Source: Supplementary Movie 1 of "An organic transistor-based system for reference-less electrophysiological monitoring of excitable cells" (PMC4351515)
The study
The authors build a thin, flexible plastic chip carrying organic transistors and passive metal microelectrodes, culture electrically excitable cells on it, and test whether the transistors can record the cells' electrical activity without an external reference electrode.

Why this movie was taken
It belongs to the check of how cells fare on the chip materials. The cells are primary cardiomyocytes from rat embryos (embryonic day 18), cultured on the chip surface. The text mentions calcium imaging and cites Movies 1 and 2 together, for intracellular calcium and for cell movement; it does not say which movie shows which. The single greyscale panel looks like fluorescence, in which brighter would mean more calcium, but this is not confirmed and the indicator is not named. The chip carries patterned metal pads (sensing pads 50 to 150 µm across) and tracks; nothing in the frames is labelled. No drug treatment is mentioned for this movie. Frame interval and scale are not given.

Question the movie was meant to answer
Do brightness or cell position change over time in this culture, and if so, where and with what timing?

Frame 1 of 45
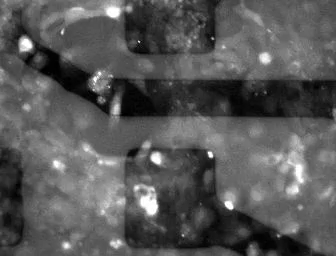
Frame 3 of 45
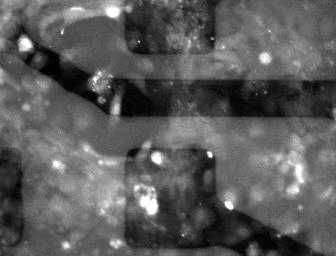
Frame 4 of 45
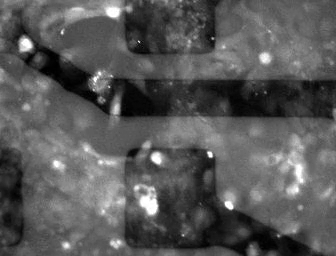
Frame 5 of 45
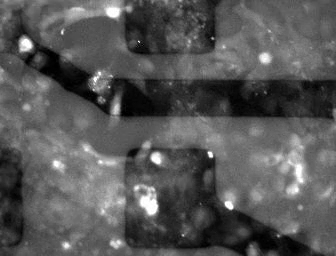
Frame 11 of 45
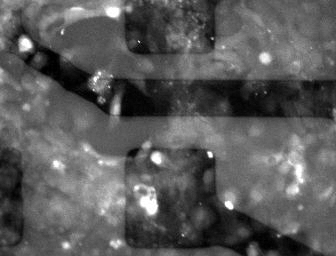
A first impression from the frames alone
One elongated cell keeps a rhythm about twice as fast as the network beside it, neither captured by it nor capturing it. Seen: the cell flashes about thirteen times (near frames 1-2, 6, 10, 13-14, 17, 20, 23-24, 27, 30-31, 34, 38, 42 and 45), while the network fires six times at about 8.4-frame spacing. The flashes fall in mid-rest, during beats and just after beats. Known: in a coupled sheet the fastest site normally drives the rest, and a single cell is usually silenced or entrained by a large sheet's electrical load. Inference: block in both directions, like a microscopic parasystolic focus, best fits missing or very weak gap junctions. A nodal-like cell, a non-muscle cell with a calcium oscillator, or a cell lying above the layer would also fit.

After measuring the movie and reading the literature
One heart-culture cell flashes to its own rhythm
In one movie of a beating rat heart-cell sheet, one elongated cell flashes with calcium about 2.3 times as often as the sheet and shows no full-size response to its six beats; why it is independent is untested, though in 1 of its 13 flashes the light clearly moved along the cell.

The tests that would settle mechanism (voltage, pacing, dye transfer, markers, faster imaging) cannot be run on this movie. What follows rests on one cell, 13 flashes and six network beats.

One elongated cell right of the upper pad keeps its own time. Its background-subtracted brightness has SD 8.2, against a 99th percentile of 2.6 for the same mask placed at random. Flashes come every 3.5-3.7 frames and network beats every 8.4, a ratio of about 2.3 rather than 2. Motion is under 0.3 px and no frames repeat.

Flashes show no preferred network phase (R=0.07, p=0.64) and no locking ratio survives testing six (p=0.59), although 3:1 alone gives p=0.02-0.04. In four of six beats the cell does not flash; in two a flash coincides. An evoked rise of 12 grey levels or more would have been found 95% of the time, against flashes of about 20, but a rise of 4 only 34%. The cell's regression on the network is slightly negative, just beyond the null's 5th percentile. So a full-size response is excluded and weak coupling is not. Surroundings do not visibly respond to its flashes.

The proposed electrical focus with block in both directions goes beyond the data. In one of 13 flashes (frames 23-24) the upper end fades as the lower end brightens, exceeding all 1,220 control placements, which were not amplitude-matched; in another (30-31) the lower end is late. That hints at calcium released from internal stores and spreading along the cell, which would not need to excite neighbours. The other 11 flashes show no clear travel, direction is inconsistent, and the estimated speed is above the published 118 µm/s. I put store release at 45% and an uncoupled, electrically firing cell at 35%. The cell's type, health and position in depth are unknown.

The source paper does not report it. The supplement names the movie as Oregon Green BAPTA-1 calcium imaging and says the culture beat in synchrony; none of the five figures shows these signals.

The nearest paper opened, PMC9842683, shows fast calcium waves in injured rat heart cells, asynchronous to the heart, unresponsive to pacing and not spreading. Cultured myocytes without contacts also oscillate at unrelated rhythms (PMC3338611). What is left as new is the instance: one off-rhythm cell in an untreated beating culture. It is a tidy example of a known kind.

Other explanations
1. Uncoupled cell firing action potentials (immature, nodal-like or atypically shaped myocyte), the reader's parasystole-like focus: about 35%. For: 11 of 13 flashes look simultaneous along the cell; regular and fast; the paper gives 0.4-4 Hz for such cultures, and about 2.4 times a ~1 Hz network fits that range; odd-shaped beating ventricular cells are described. Against: handover at 23-24. 'Block in both directions' is not shown beyond poor coupling; no voltage or pacing data. 
2. Non-muscle cell with a calcium oscillator: about 10%. For: shape; pre-plating only reduces such cells. Against: rate is fast for them (established knowledge). 
3. Cell lying above the sheet: about 6% as a separate account; compatible with the leading reading and rival 1, not separable in one widefield plane. 
4. Integer locking or aliasing: about 3%. Against: R=0.07; best-ratio p=0.59; troughs between flashes. For: 3:1 uncorrected p=0.02-0.04; only 13 flashes; frame time unknown. 
5. Motion, noise, compression, repeated frames: under 1%.

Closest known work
Nearest: PMC9842683 (opened): saponin-injured myocytes in perfused rat heart show about 131 waves/min/cell, asynchronous to the heart, unresponsive to pacing, not spreading to neighbours. Same: fast own rhythm without spread. Differs: deliberate injury, many cells, waves shown and pacing tested; here one cell, no stated injury, embryonic culture, waves clear in 1 of 13 flashes, no pacing. Left as new: only the instance, one off-rhythm cell in an untreated, beating E18 rat culture on this chip.
PMC3338611 (opened): single neonatal rat myocytes oscillate uncoordinated, confluent ones together; 2-APB desynchronises a monolayer. No lone untreated outlier in the passages read.
PMC3123623 (opened) and PMC517946 (opened): isolated myocytes beat independently and synchronise on contact; fibroblast links lose synchrony at times. Small designed networks.
PMC9313223 (opened): review of atypically shaped beating cardiomyocytes; candidate cell type only.
PMC3584107 (opened): nothing relevant in the passages found.
Searches used title and abstract words only; older cultured-heart-cell work may be missed.

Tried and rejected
Repeated wave behaviour: not established; clear handover in 1 of 13 flashes, delayed end in 1 more. Two further end-to-end handovers above the controls' 95th percentile or close to it fall between flashes or in decay (25-26 at 4.4; 40-41 at 2.2) and are not counted as waves. Evoked response: not found, but rises below about 8 grey levels would often be missed; slope slightly below the null's 5th percentile, unexplained. Phase resetting by the beat: +0.07 or +0.30 frame, shift fractions 0.72 and 0.40. Exponential-onset fits left 33% unexplained and are not relied on. Second rhythmic cell at (275,39): two events above 3 robust SD, not claimed. Off-beat events elsewhere: 14 positive against 8 negative components, suggestive only. Spread to other pixels: none convincing; best correlation outside 0.61.

